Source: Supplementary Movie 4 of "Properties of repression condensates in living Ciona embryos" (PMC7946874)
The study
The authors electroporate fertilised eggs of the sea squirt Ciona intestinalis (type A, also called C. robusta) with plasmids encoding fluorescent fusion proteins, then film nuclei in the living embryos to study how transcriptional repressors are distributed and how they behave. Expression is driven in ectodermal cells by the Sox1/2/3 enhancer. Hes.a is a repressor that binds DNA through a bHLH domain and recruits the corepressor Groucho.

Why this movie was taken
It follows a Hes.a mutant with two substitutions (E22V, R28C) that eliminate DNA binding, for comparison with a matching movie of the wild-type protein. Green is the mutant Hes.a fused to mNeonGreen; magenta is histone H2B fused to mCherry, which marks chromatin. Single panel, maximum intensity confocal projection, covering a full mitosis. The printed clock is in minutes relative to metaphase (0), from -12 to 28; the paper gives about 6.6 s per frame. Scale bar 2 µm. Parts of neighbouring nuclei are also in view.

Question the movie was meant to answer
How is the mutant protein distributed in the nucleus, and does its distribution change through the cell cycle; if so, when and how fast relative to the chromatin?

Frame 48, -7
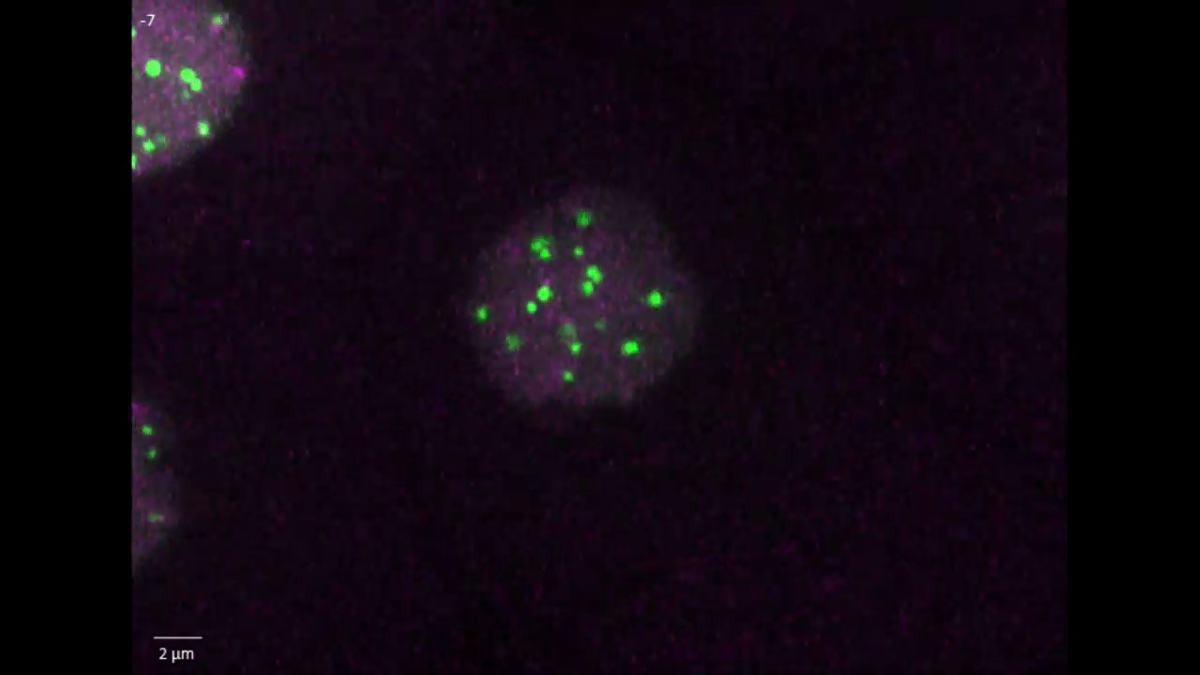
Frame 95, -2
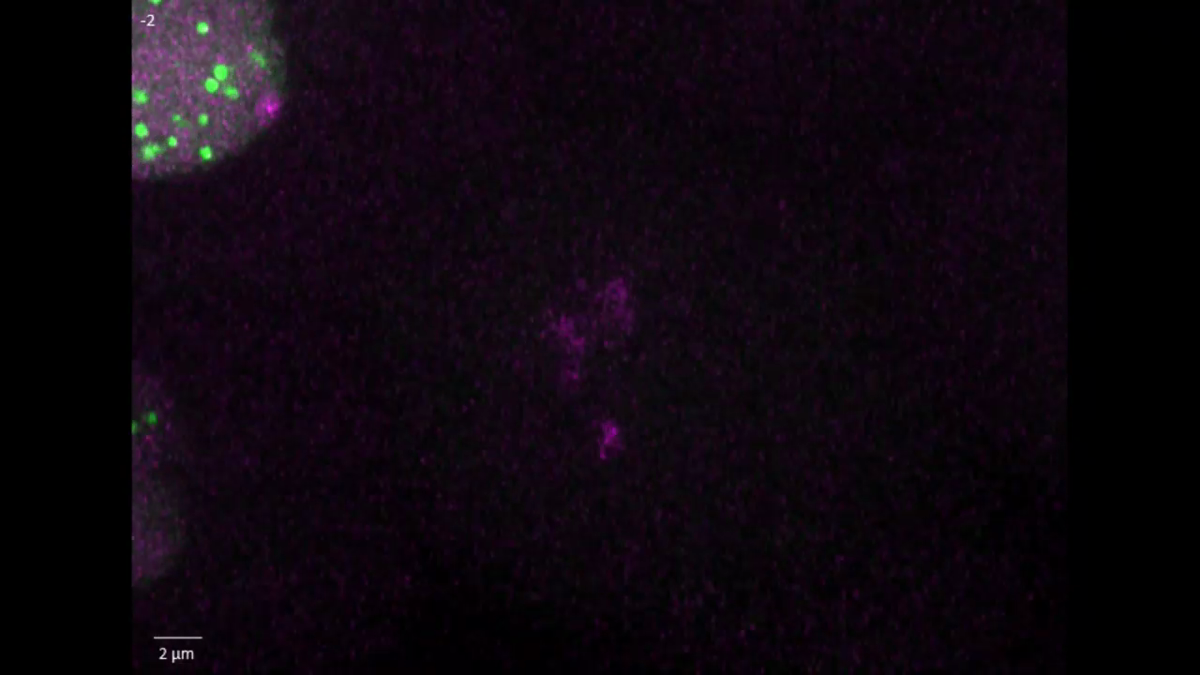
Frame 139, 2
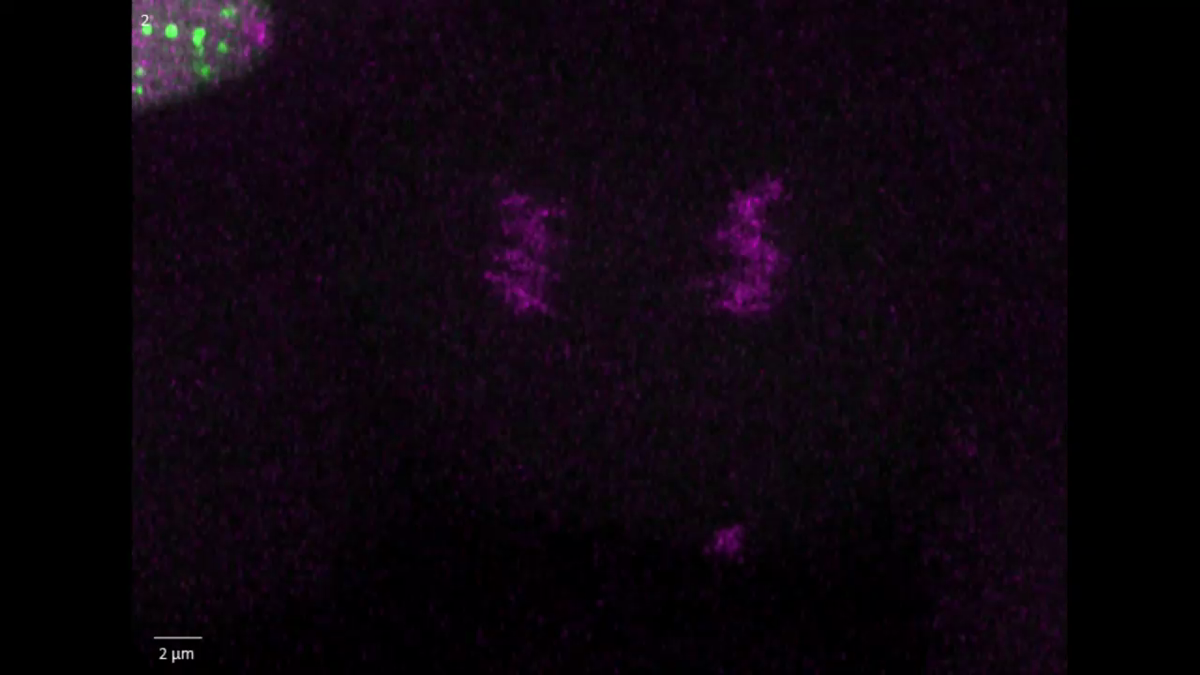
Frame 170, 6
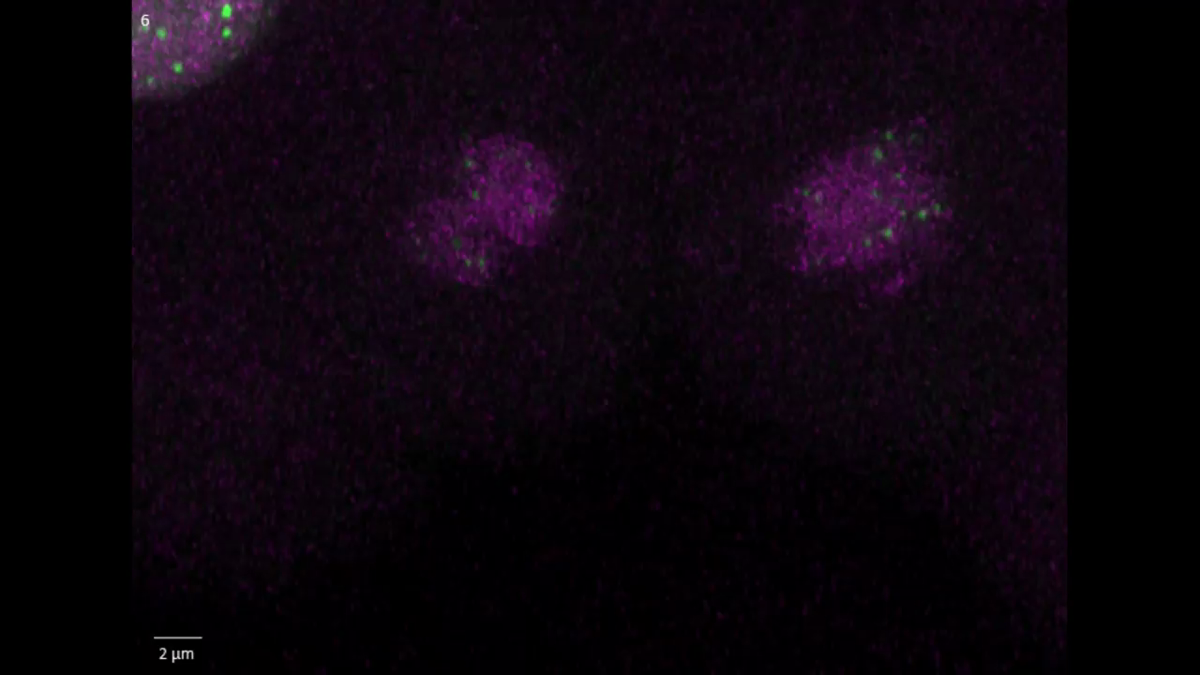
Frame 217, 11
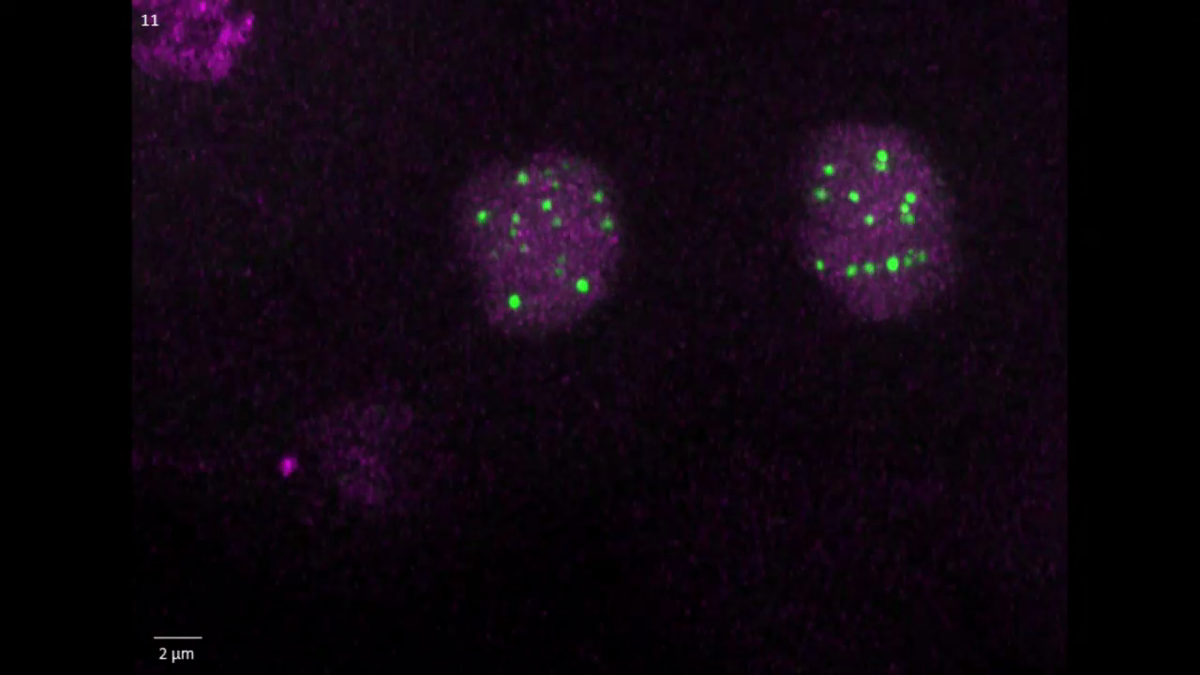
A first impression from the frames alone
Mutant Hes.a puncta dissolve while the nucleus is still closed and chromatin still diffuse. Seen: the central nucleus drops from about 15 puncta to about six by frame 75 and a few faint ones by frame 85, while a bounded diffuse Hes.a pool remains and H2B shows no separate chromosomes; the pool is gone by frame 95. The brighter neighbour repeats this order: its puncta are fading at 180-191 and almost gone at 201, with diffuse nuclear Hes.a still present, and its chromosomes are resolved at 212. Inference: an active prophase switch, such as phosphorylation of Hes.a or Groucho, lowers assembly before envelope opening can dilute the protein. Because the mutant cannot bind DNA, eviction from DNA is not the primary cause. The repeat in a cell out of phase argues against bleaching or refocusing.

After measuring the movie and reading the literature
Most repressor droplets dissolve before the nucleus leaks
In two of two sea squirt nuclei in one movie, most droplets of a repressor that cannot bind DNA were lost about a minute before the remaining protein spilled out of the nucleus; what causes the loss was not tested.

First, what could not be tested: no 3D stack, envelope marker, Groucho label or kinase inhibitor is available, so the cause is open. The count is two of two measurable mutant nuclei, from one embryo, one of them cropped.

Hes.a with a disabled DNA-binding domain collects in about fifteen droplets. In the central nucleus the punctate signal falls to half at frame 73 and to a tenth at frame 82; the diffuse pool reaches the same marks at 83 and 93. Hes.a also reports leakage: cytoplasmic green does not rise until frames 86-90. The neighbour, about 115 frames later, loses its last droplets at 200-202 and leaks at 206-208. So most droplets go before bulk release. Not all: with a threshold scaled to the diffuse level about five weak ones remain at frame 86.

The central nucleus also dims in H2B and shrinks, so I dimmed and blurred its own earlier frames. Halving the signal left fifteen droplets, and adding strong blur left twelve above the scaled threshold, against five or six really seen. Droplets passing outside the imaged depth are not excluded. Chromatin was coarsening from about frame 72, so it was not diffuse throughout.

A remaining soluble pool does not prove a switch, and that pool itself falls by about half before release in both nuclei. The better test is at matched levels. At frame 202 the neighbour has a diffuse level of 26 and no visible droplets; the two daughters, at 17 and 20, have nineteen and sixteen. The central mother, at level 13, keeps a sixth of the relative punctate signal that the daughters show at 13-14, or less. Corrected for H2B the neighbour's excess shrinks to 1.2-1.4 fold, so this favours a change in assembly over dilution without settling it.

The effect is not shown for Hes.a in general. In the one wild-type nucleus measured, puncta fade with the pool and a few outlast it. Fibrillarin bodies fade ahead of their pool, but leakage timing there is unclear.

The paper reports dissolution and that the mutant is faster; Fig. 5b plots number and mean intensity, with 30-frame averaging and droplets included in the mean. Early loss of nucleolar factors in prophase is known, Cdk1 phosphorylates Groucho, and CDK control of condensates has been proposed. What is left as new is the order in this mutant and the matched-level comparison: a new case of a known kind.

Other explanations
1) Lower nuclear concentration through a small leak, export or degradation. For: diffuse Hes.a falls about half before release in 2 of 2 nuclei; by a rough geometric estimate (inference) droplets hold only 5-10% of nuclear protein, so a modest fall could dissolve them and leave a diffuse pool without any switch; PMC8823707 shows leak before lamina loss. Against: no cytoplasmic rise, though a small leak into a large cytoplasm could be missed; daughters keep droplets at lower levels, though the H2B-corrected margin is small; wild-type puncta occur over about an eight-fold intensity range (Supplementary Fig. 2). About 15%.
2) Groucho leaves or becomes limiting first. Nothing for or against in this movie; a form of lost assembly that needs no phosphorylation of Hes.a. Included in the 30% gap between the two likelihoods above.
3) Focus or depth. For: central H2B and area fall. Against: simulated dimming and blur do not reproduce the loss; the neighbour repeats it with H2B nearly steady to f198. Loss of puncta beyond the stack is not excluded. About 10% as main cause.
4) Bleaching. Against: stable first 50 frames, and daughters gain droplets while the neighbour loses them. Under 2%.
5) Eviction from DNA. The mutant is stated not to bind DNA; pairing with native Hes proteins is untested. Under 5%.

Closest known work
Nearest: PMC7946874 (source, opened): the same dissolution in the same cell. Left as new: its order relative to the soluble pool and to release into the cytoplasm, the comparison at matched diffuse level with daughters, and the contrast with one wild-type nucleus. PMC8823707 (opened, passages): in chicken cells ribosome-biogenesis factors leave chromatin in earliest prophase, before envelope breakdown, while many transcription factors leave after it; leak can precede lamina loss. Same kind of order, different bodies. PMC10562473 (opened, passages): CDK control of condensation proposed for many nuclear bodies; Hes and Groucho not covered in the passages read. PMC10281550 (opened, passages): Cdk1 phosphorylates Groucho; no puncta found. DYRK3 work seen only as described in PMC10562473.

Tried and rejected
'A diffuse pool remains, therefore an active switch': insufficient, since a small fall near a threshold looks the same. 'All puncta go before opening': narrowed to most, because about 5 weak puncta persist to f86 with a scaled threshold. 'Chromatin still diffuse': true only until about f72. General claim for Hes.a: rejected, wild type 0 of 1. First script printed nothing; fixed window in the neighbour gave nan; neighbour half-times for counts spoiled by the clock digit; edge nuclei of Movie 3 inconclusive.

